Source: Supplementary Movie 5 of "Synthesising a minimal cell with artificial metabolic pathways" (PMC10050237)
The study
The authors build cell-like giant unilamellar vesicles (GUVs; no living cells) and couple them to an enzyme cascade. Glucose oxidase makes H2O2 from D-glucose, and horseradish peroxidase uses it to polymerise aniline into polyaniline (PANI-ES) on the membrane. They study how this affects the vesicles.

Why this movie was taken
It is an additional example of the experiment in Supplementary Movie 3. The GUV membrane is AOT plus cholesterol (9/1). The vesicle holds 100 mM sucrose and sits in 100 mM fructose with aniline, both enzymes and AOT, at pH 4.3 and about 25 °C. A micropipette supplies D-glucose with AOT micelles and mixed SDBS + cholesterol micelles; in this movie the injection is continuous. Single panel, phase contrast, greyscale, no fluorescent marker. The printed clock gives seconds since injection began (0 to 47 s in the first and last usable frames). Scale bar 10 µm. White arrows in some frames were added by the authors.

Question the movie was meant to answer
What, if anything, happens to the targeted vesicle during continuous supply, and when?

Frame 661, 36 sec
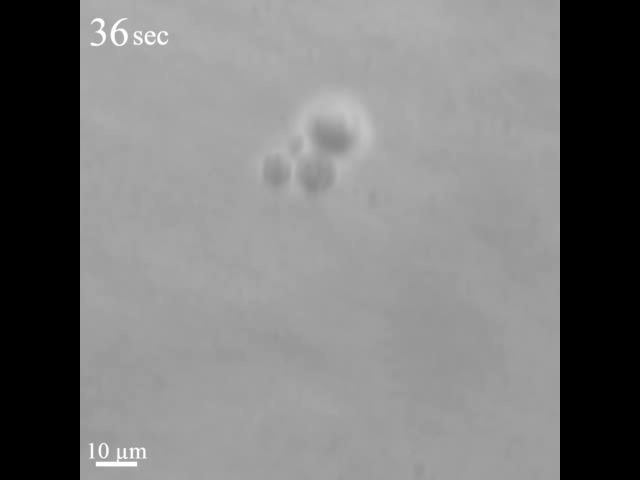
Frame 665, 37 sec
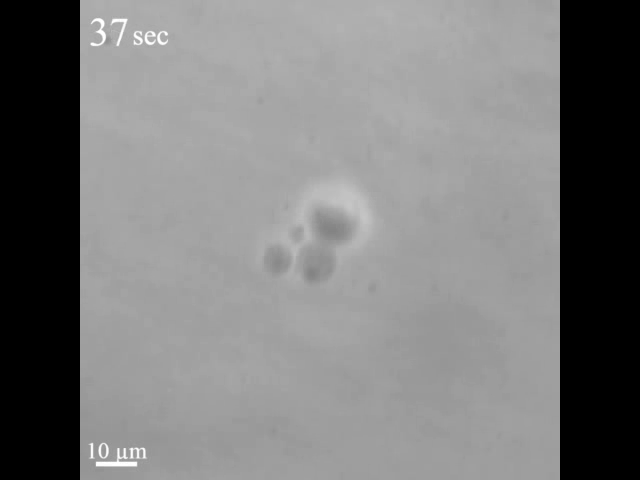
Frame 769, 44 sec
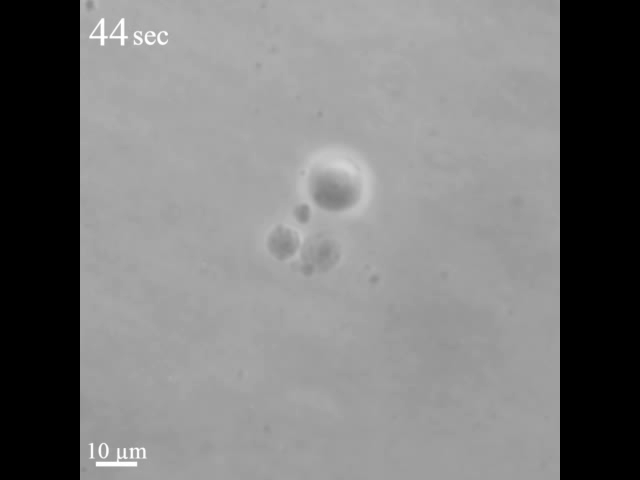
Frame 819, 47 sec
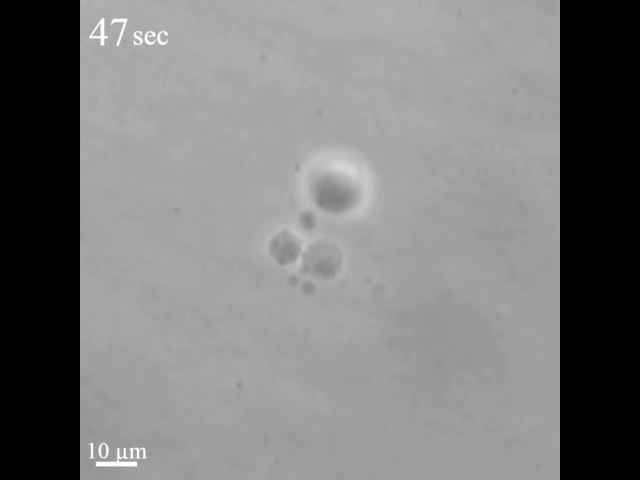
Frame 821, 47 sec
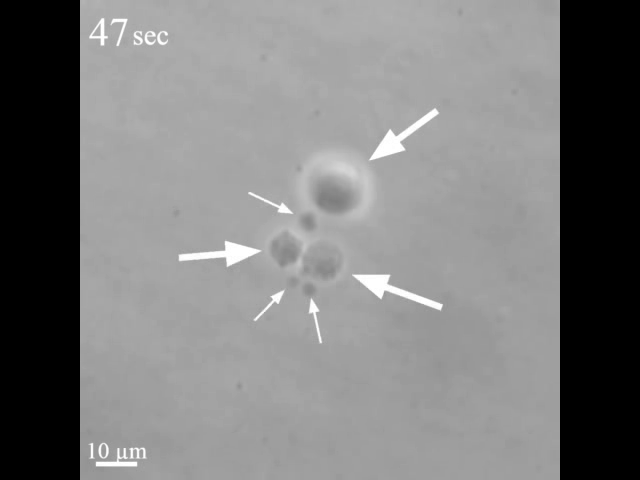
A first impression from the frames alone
The smallest daughter changes from smooth to bumpy and angular within about 1-2 s, then stays that way. Seen: the sphere is round and nearly smooth at 34-37 s, scalloped with dark rim spots at 38 s, and still knobbly at 44-47 s, on both sides of the defocused interval at 40-42 s. The middle sphere, in similar focus at 38 s, keeps a smoother outline, so focus alone is a weak explanation. Inference: surplus membrane may be breaking into many unreleased micro-buds, which would be a multi-bud state and not another two-way split. Alternatives are a patchy stiff PANI-ES or enzyme deposit, or adhering micelle-derived vesicles. A closed sphere with spare area usually undulates or changes shape smoothly, so lasting fixed facets suggest local curvature or stiffness.

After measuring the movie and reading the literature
Small daughter vesicle grows a bud-like peak
In one vesicle of one movie, the smallest of three main daughters, already slightly faceted, gains one lasting bud-like peak and more spots at about 37-38 s; the paper's Fig. 4a and Movie 2 show a bumpier vesicle of the same kind that sheds small vesicles.

The first reader said that the smallest of three main daughter vesicles turns from smooth to bumpy at 37-38 s and stays so, perhaps with many micro-buds. The tests that would separate membrane buds from deposits (dye, z-stack, PANI-ES map, glucose-free supply) cannot be run on these movies. The test that could be run, rim roughness, came out against a step.

What is seen, in 1 of 3 main spheres, is narrower. Registered averages show one bud-like peak appearing on the upper rim from frame 669, plain by 685-701 and still there at 757-819, with clearer dark spots. Rim sharpness is nearly equal before and after, so simple defocus is unlikely. Texture rises and solidity and circularity fall, but these are weak supports. In Movie 2, texture did not follow an obviously bumpy vesicle, and solidity dipped briefly to 0.932 in a smooth one.

Several results go against the stronger claim. The sphere has facets, a notch and a nub from frame 551. Solidity returns to 0.951 at 791-805, and texture was already 1.42 at 607-628. The middle sphere's texture also rises. Motion smears frames 659-667, hiding onset, and rotation may contribute.

Of five other movies opened, one shows the state clearly: in Movie 2 vesicle 3b becomes knobbly at 62-70 s while shedding small vesicles. Its solidity falls from 0.95 to 0.90; 2b also drops to 0.91 late, while 3a ends at 0.96. Movie 4 is a possible second case, by eye only. It was not seen on main daughters in Movies 3 and 6 or in Movie 1.

The best reading, about 65% likely, is the start of asymmetric budding. Another bud forms beside the sphere in the same seconds, and small vesicles lie there by 789-819, which the authors caption as smaller GUVs at ~47 s. That the peak is membrane, and that surplus area drives it, is inferred. A stuck vesicle, a deposit or rotation remains possible.

The source paper is the nearest work opened. It reports late asymmetric division, and its Fig. 4a pictures a knobbly 3b. Figs 4 and 5 were viewed; Supplementary Fig. 6 was read only as legend text. Outward budding with area gain is known in other vesicles. What is left is a small, undescribed detail: one peak and its timing.

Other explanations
Adhering small vesicle or debris: about 12%. For: free particles are in the field and onset is hidden by smear. Against: the peak is first seen at the rim and no arrival was seen. 
Patchy PANI-ES or enzyme deposit: about 10%. For: dark spots, rising contrast. Against: the single peak looks like a bud; there is no composition data either way. 
Rotation of pre-existing facets, with focus and compression: about 13% as the whole explanation, and a likely contributor. For: facets from 551, cluster motion at 659-667, no roughness step, poor pattern correlation. Against: matched rim gradient, and the peak persists in averages.

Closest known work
PMC10050237 (source, opened): nearest. Same system, asymmetric late division reported, bumpy 3b pictured in Fig. 4a. Left as new: only the timing of one peak in Movie 5 and the remark that the outline is bumpy. 
PMC6096984 (opened, passages): area increase with positive spontaneous curvature gives outward micrometre buds; light-driven, different membrane. 
PMC9224789 (review, opened, passages): summarises Kurisu 2019 AOT/PANI-ES growth and division; no bumpy outline in those passages. 
PMC10784401 and PMC6336860: not opened, search abstracts only (multispheres; budding with lipid synthesis). 
Kurisu et al. 2019 itself was not found, so not read.

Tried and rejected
First rim tracker: unstable middle-sphere fits with impossible radii, discarded. Full-circle tracker: no step, and blind to the top rim. Full-contour roughness: no step at 37-38 s. Bump-pattern correlation: inconclusive. Texture: failed its Movie 2 control. Solidity: followed 3b but also fell in 2b and briefly in smooth 3a. Middle sphere as unchanged control: rejected, its texture rose and its values after 757 are affected by overlap and focus.

